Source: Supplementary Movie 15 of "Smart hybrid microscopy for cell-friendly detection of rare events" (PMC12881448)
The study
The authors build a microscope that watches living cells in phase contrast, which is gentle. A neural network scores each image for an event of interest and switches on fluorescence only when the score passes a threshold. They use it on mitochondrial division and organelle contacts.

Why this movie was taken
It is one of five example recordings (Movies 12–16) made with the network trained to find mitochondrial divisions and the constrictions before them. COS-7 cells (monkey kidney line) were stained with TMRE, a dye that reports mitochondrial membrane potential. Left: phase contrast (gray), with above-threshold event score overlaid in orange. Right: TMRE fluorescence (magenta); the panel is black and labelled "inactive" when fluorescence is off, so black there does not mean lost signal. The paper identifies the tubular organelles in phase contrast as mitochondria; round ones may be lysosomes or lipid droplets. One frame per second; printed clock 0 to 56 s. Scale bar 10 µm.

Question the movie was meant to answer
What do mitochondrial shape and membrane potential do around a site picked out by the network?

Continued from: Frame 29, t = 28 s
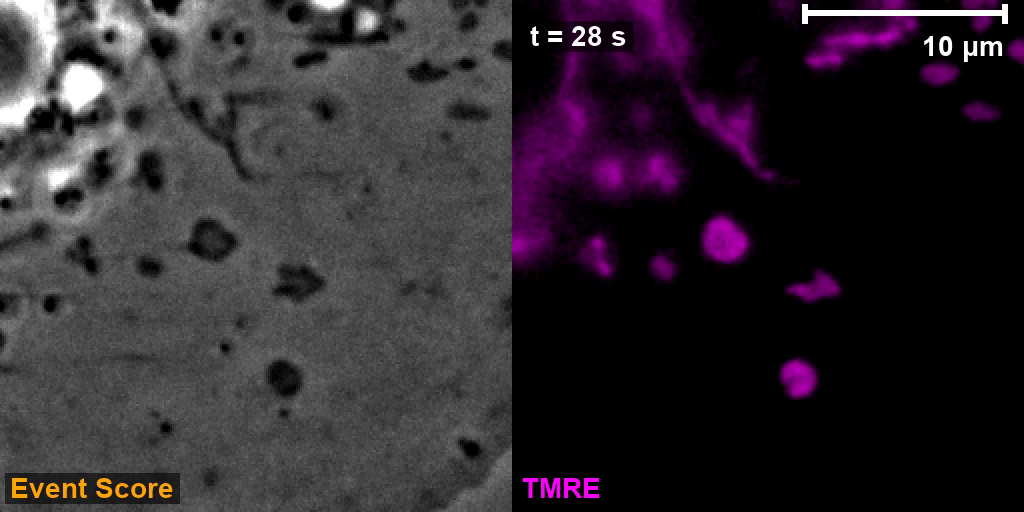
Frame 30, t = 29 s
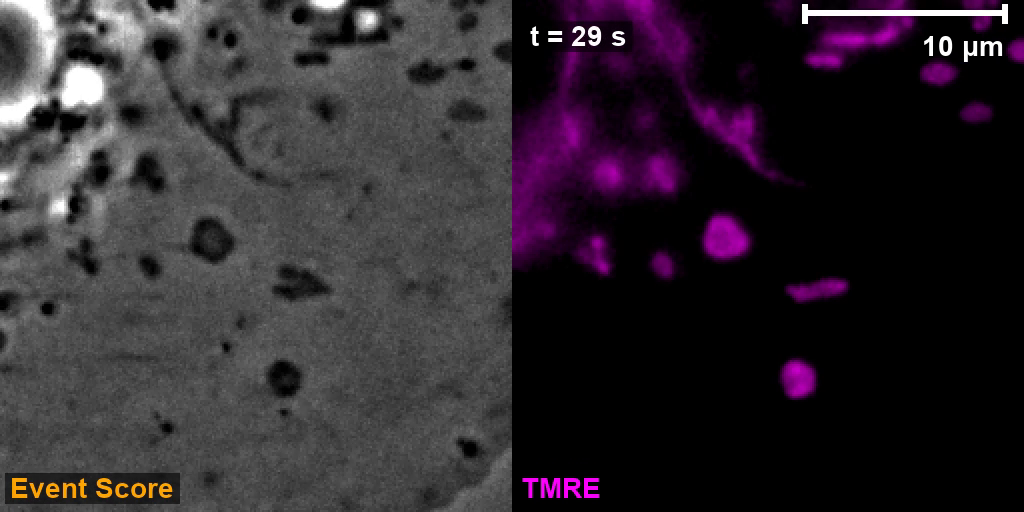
The branched mitochondrion is still being drawn out. The fine tubule, at first only a faint TMRE strand, is now clearly visible in phase contrast too, curving about 2 µm beyond the former blunt tip. In TMRE the tubule is more continuous and reaches roughly 0.3–0.4 µm farther. Matrix therefore follows the membrane into an energised tubule, rather than the membrane pulling out as an empty tether. This strengthens the case for kinesin pulling along a microtubule, although a moving ER contact could do the same. At its inner end it stays joined to the tubule from the crowded region, so the pair spans a single stretched line.

The hook daughter's compaction was brief. Its body becomes a slim rod about 3 µm long in TMRE, its outer end advancing by about 0.4 µm as the side lobe disappears. Phase contrast still shows the arrowhead, partly because it was captured slightly earlier and partly because the nested round body without TMRE still lies against the hook. Renewed pulling along one axis would explain the change.

The swollen daughter keeps its thin process toward the crowded region. Thirteen seconds after the gap opened, both daughters remain separate and hold TMRE.

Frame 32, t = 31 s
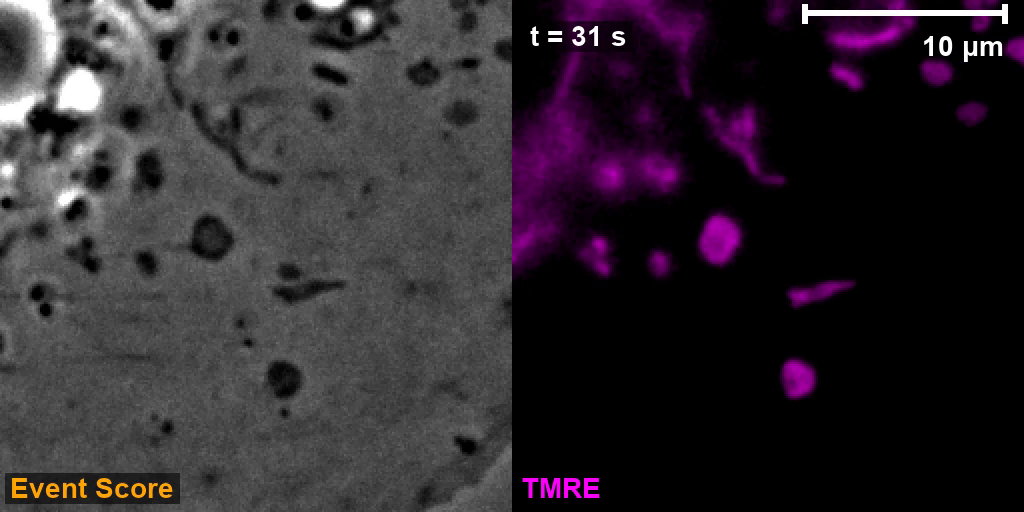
The tubule and the branched mitochondrion part again after about five to six seconds together. They are still joined at 30 s, but by 31 s they are separated where they met at 25–26 s, by about 0.5 µm in phase contrast and 1 µm in the probably later TMRE image. Because two separate mitochondria came together here, this is best read as the end of a contact or of a kiss-and-run fusion rather than the division of one mitochondrion; only a fused pair would need scission. No above-threshold score appears, which fits a simple parting but could also be a missed event. Both sides keep TMRE, so neither shows a gross loss of potential.

The fine outer tubule also shortens by about 1 µm and thickens. In TMRE it begins retracting at 30 s, before the gap is visible, so its motor or tether probably slipped before the pair parted.

The hook daughter stretches farther outward in both views. As it narrows, it uncovers the round body without TMRE that has nested in its curve since the start; this body has not moved, so it is a separate lysosome or droplet rather than a depolarised fragment. The first two daughters remain energised.

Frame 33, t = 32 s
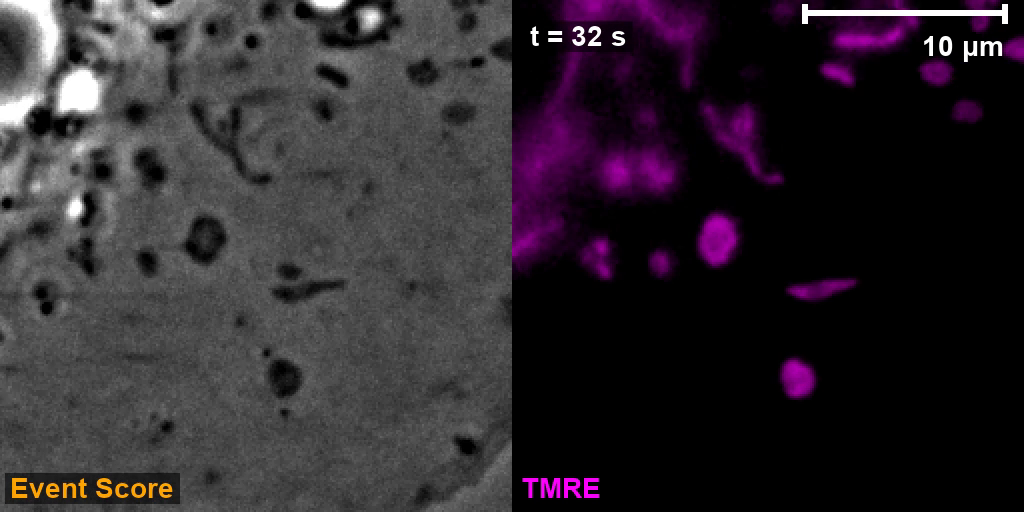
The parting near the crowded region widens, and the two mitochondria move independently. In phase contrast the gap grows from about 0.6 to 1.1 µm, almost entirely because the tubule's tip pulls back and straightens toward the crowded region it came from; the branched mitochondrion's inner end barely moves. This resembles the first division, where the neck recoiled and the hook's end stayed put, but here the retreat could equally be motor-driven withdrawal of the tubule that had grown out. The outer tubule of the branched mitochondrion shortens by another 0.4 µm and curls, fitting a lost pull. Both sides keep TMRE, and still no score is displayed.

The hook daughter's inner end loses its small fork and tapers into a smooth spindle, while the round body without TMRE stays where it has been throughout. Sixteen seconds after the first gap, both daughters remain energised.

A tiny body without TMRE probably travels about 1 µm to beside the lowest energised mitochondrion, at motor-like speed; contact is not resolved.

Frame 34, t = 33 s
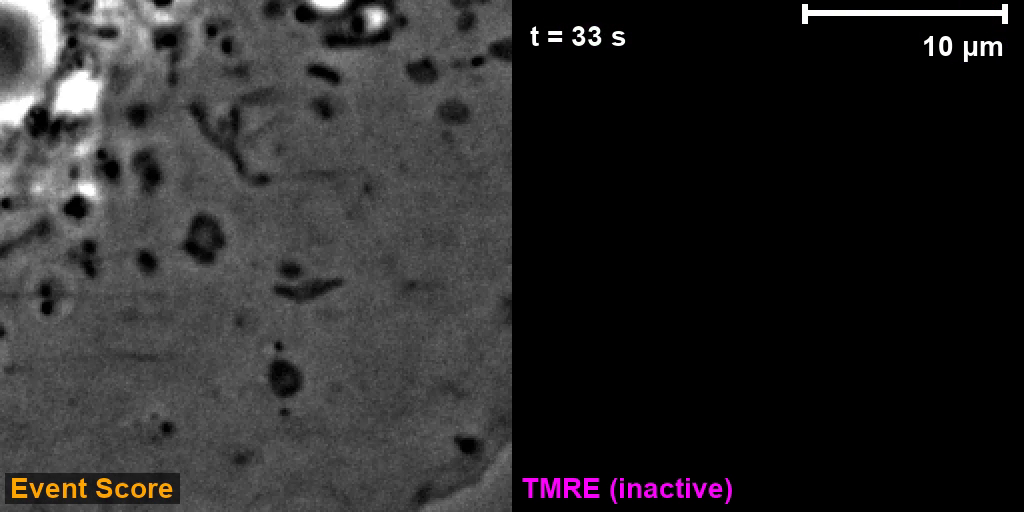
The potential record ends here: TMRE imaging has switched off, so the dark panel is not depolarisation. The last reading, at 32 s, leaves the two daughters of the division energised for 16 s after their gap opened. Over those 16 s their dye signal fell by nearly 30%, much as it did in the undivided lowest mitochondrion, so the slow decline fits bleaching or general dye loss rather than an effect of division. The branched mitochondrion and the tubule that had touched it were followed for only about a second after parting. Later potential loss in any of them would now go unseen.

In phase contrast, the tubule draws back by roughly another 0.5 µm toward the crowded region, while the branched mitochondrion hardly moves, so their contact has ended for now.

The swollen daughter turns from nearly round to slightly lobed, and the hook daughter bows a little, so outside forces probably still act on both. The tiny body beside the lowest mitochondrion shifts about 0.6 µm around its edge, so their proximity need not mean a stable contact.

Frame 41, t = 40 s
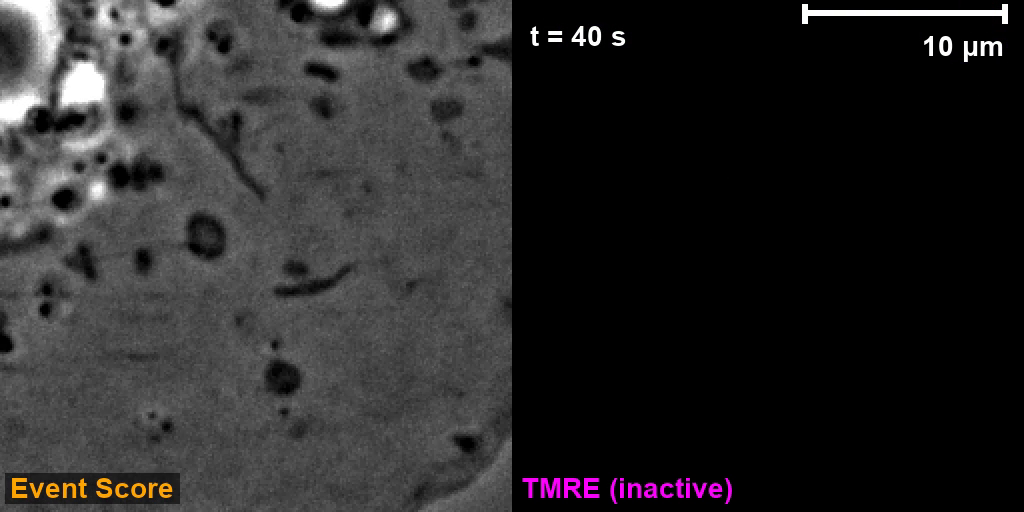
The tubule from the crowded region returns to the branched mitochondrion, so the pair makes a second contact. Its tip pulled back until about 33–34 s, then grows out again by roughly 1.3 µm. By 38 s it lies almost beside the branched mitochondrion's inner end, and at 39–40 s phase contrast shows a continuous, kinked junction. In other cells, mitochondria fuse through mitofusins on the outer membrane and OPA1 on the inner one. With TMRE off, overlap or end-to-end contact cannot be told from a shared matrix. The tip looks free at 36 s, so nothing shows that a tether guided it back; regrowth along the same microtubule would explain the return to one spot.

The outer tubule of the branched mitochondrion swings from a hook into a straight extension between 36 and 38 s, probably under renewed outward pull. The lowest mitochondrion throws out a short point at 37 s and takes it back within a second, a brief tug. The hook daughter lengthens and bends at its outer end, while the swollen daughter rounds up. These two remain apart; their potential is now unknown.

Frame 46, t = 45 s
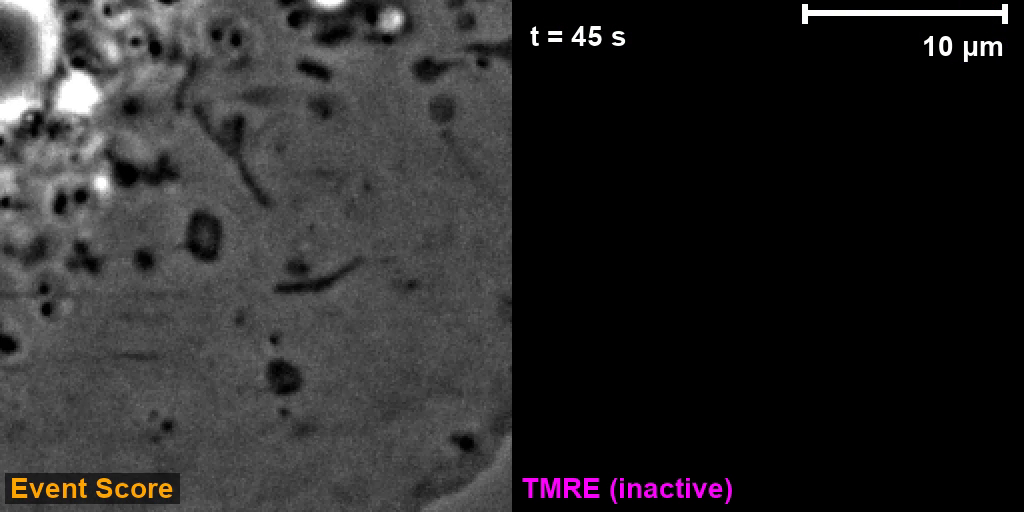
The second meeting ends without lasting fusion. By 41 s the tubule has a free tip beside the branched mitochondrion's inner end, and by 42 s it has slid more than 1 µm past it. A lastingly fused tubule would have kept the ends joined, so overlapping ends are the simpler reading. The tubule then draws back about 1.5 µm and tilts, leaving a clear gap of 0.7–0.8 µm at 44–45 s, while the branched mitochondrion's end hardly moves. Brief fusion followed by another division cannot be excluded without matrix signal. Growing, sliding and withdrawing along one line fits a mitochondrial tip being driven back and forth on a microtubule.

Pulling continues at the periphery. The branched mitochondrion's outer tubule bends at its tip, then straightens within the last second, as if recaptured by a motor or tether. The hook daughter's outer end advances about 0.5 µm, and an energy-unknown rounded mitochondrion on the far side trails a faint, fine tubule. The swollen daughter grows more angular. The first two daughters remain apart; no score is displayed and TMRE imaging stays off.

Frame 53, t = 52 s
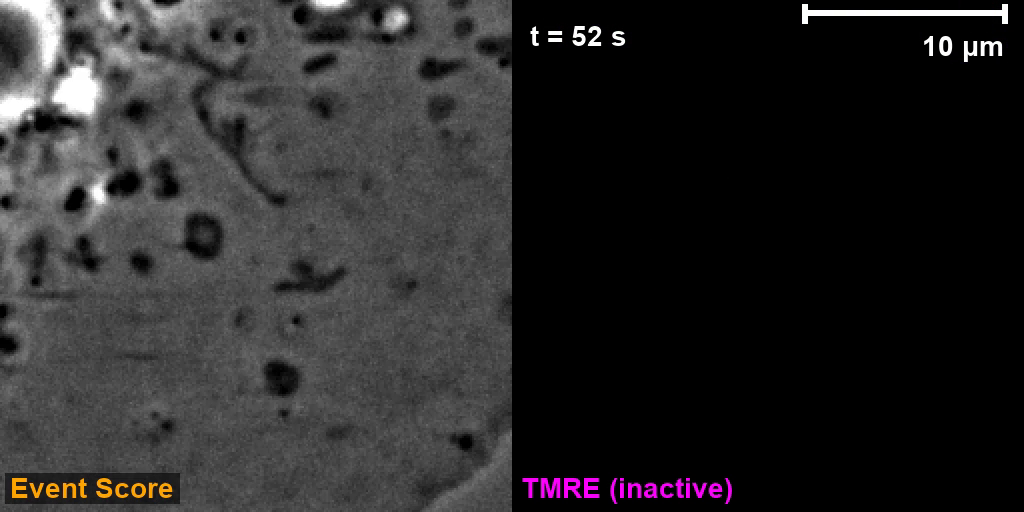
The tubule makes a third contact with the branched mitochondrion. It draws back and folds into a sharp bend until about 48–49 s, leaving a short limb that points toward the branched mitochondrion. Between 51 and 52 s this limb lengthens by roughly half a micrometre or more and curls onto the branched mitochondrion's inner end, whose dark knob stays almost where it was. So the visiting tubule does the moving, and the branched mitochondrion still appears held in place. They look continuous at 52 s, but after the transient contact near 40 s this is no evidence of fusion. The outer tubule of the branched mitochondrion meanwhile advances about 0.8 µm.

The hook daughter loses roughly 0.9 µm from its outer end over several seconds while its inner end stays put, fitting a released pull. The swollen daughter rounds up, keeping its fine process.

Near the crowded region, two abutting dark bodies part between 47 and 48 s and move about 1 µm apart. They could be separating neighbours or a dividing organelle; no score appears. With TMRE off, potentials remain unknown.

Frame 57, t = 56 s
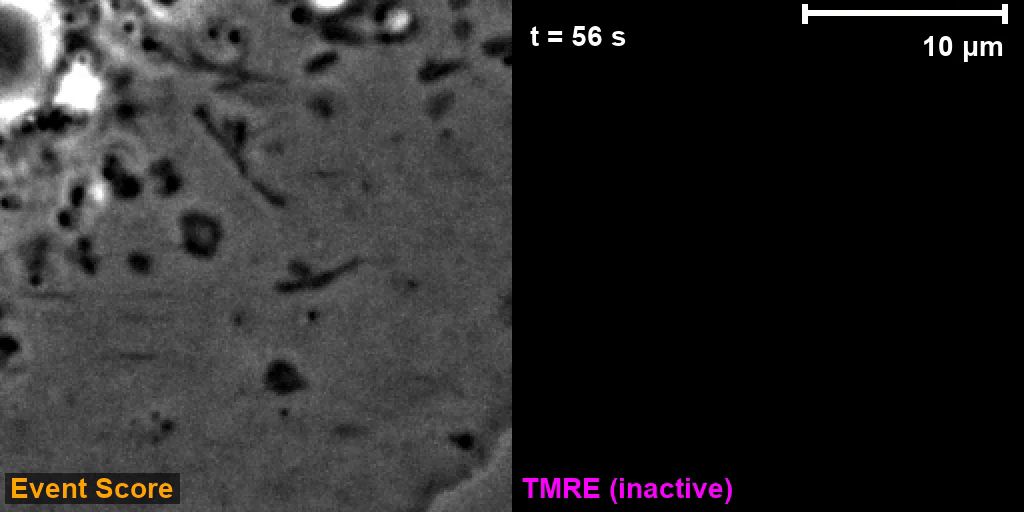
The third contact also fails to last. Between 53 and 54 s the tubule's limb lets go of the branched mitochondrion's inner end and draws back toward the tubule's bend, leaving a gap of nearly 1 µm, while the branched mitochondrion keeps its blunt knob. The faint strand now seen beside the tubule is this withdrawn limb, so there is no sign that anything broke off. The bend itself is drawn outward by somewhat under 1 µm by 56 s, as a motor or tether might do.

The hook daughter is pulled out again by nearly 1 µm, while the swollen daughter becomes angular around a pale centre, perhaps flattened or ring-shaped. Near the crowded region, a dark body elongates at 55 s and becomes two by 56 s; two distinct bodies were visible there at 43–48 s, so neighbours parting again is likelier than division, and no score appears.

The first two daughters remain apart 40 s after their gap opened. Potential was followed only for the first 16 s, without visible collapse, so the movie supports division at the scored site with both sides staying energised at first; their later potential is unknown.

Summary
Mitochondria in this thin cytoplasm are pulled, reshaped and cut while their inner membranes hold the voltage that retains TMRE. From 0 to 9 s, shifting tension, probably from motors or tethers, draws the neck of the mid-field mitochondrion thin and bends its hook. The network scores the neck–hook junction from 10 to 16 s. TMRE imaging starts at 14 s and shows the matrix dipping there. A gap opens at 16 s and reaches about 2 µm by 20 s, mainly through recoil of the neck. The swollen daughter absorbs its stub and rounds up, while the hook is repeatedly pulled out and released around a stationary round body without TMRE that lay in its curve from the start. Both keep TMRE until imaging stops after 32 s, and they remain apart at 56 s. Elsewhere, a tubule grows out of the crowded region at 22 s, meets a branched-looking mitochondrion at 25–26 s and parts from it at 31 s, without a score; that mitochondrion meanwhile extends a thin energised tubule (28–29 s). The pair meets again near 40 s and 52–53 s, but no meeting lasts.

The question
The movie answers partly: clearly for shape, incompletely for potential. The scored site is a local constriction that becomes a division. The neck straightens by 7 s, the matrix dips at 14–15 s, the gap appears at 16 s, and both phase and TMRE show separation at 18–20 s. Both sides hold TMRE from 14 to 32 s, so neither visibly collapses during division or for 16 s afterward. From 16 to 32 s the dye signal falls by nearly 30% in both daughters and by about the same in an undivided mitochondrion below, so the decline is not specific to division and fits bleaching or general dye loss. Readings begin only after narrowing, so there is no earlier baseline. Brief or small dips could be missed at one frame per second, and thickness also affects brightness. The black panel after 32 s says nothing about potential.

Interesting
1. Pulling precedes the division, and recoil is one-sided: the neck retracts while the hook's cut end at first barely moves. In COS-7 cells, tensile force can drive fission of thin tubules with DRP1 (PMC10998583). Tension may assist scission here, with one side anchored. Confidence: moderate for tension, low for cause. Test: image Drp1, ER and microtubules together, and inhibit kinesin or Drp1.

2. A tubule visits the same mitochondrion three times, staying joined for five to six seconds the first time with unbroken TMRE across the junction. This may be kiss-and-run fusion, which can exchange matrix contents (PMC9626967), or contact without fusion. Confidence: high for repeated transient contact, low for fusion. Test: photoactivate a matrix marker in one partner and watch for transfer, with and without mitofusins or OPA1.

3. Energised mitochondria become rounder during TMRE imaging: the lower tadpole-shaped one from 15–16 s, two far rods by 28–32 s, and the swollen daughter, whose centre also turns paler in phase contrast from about 18–20 s and stays so. One far rod is elongated again by 56 s. Released tension, mild swelling or light stress could explain this. Confidence: high for rounding, low for cause. Test: compare phase-only and varied light doses in unstained and stained cells, with matrix and outer-membrane markers.

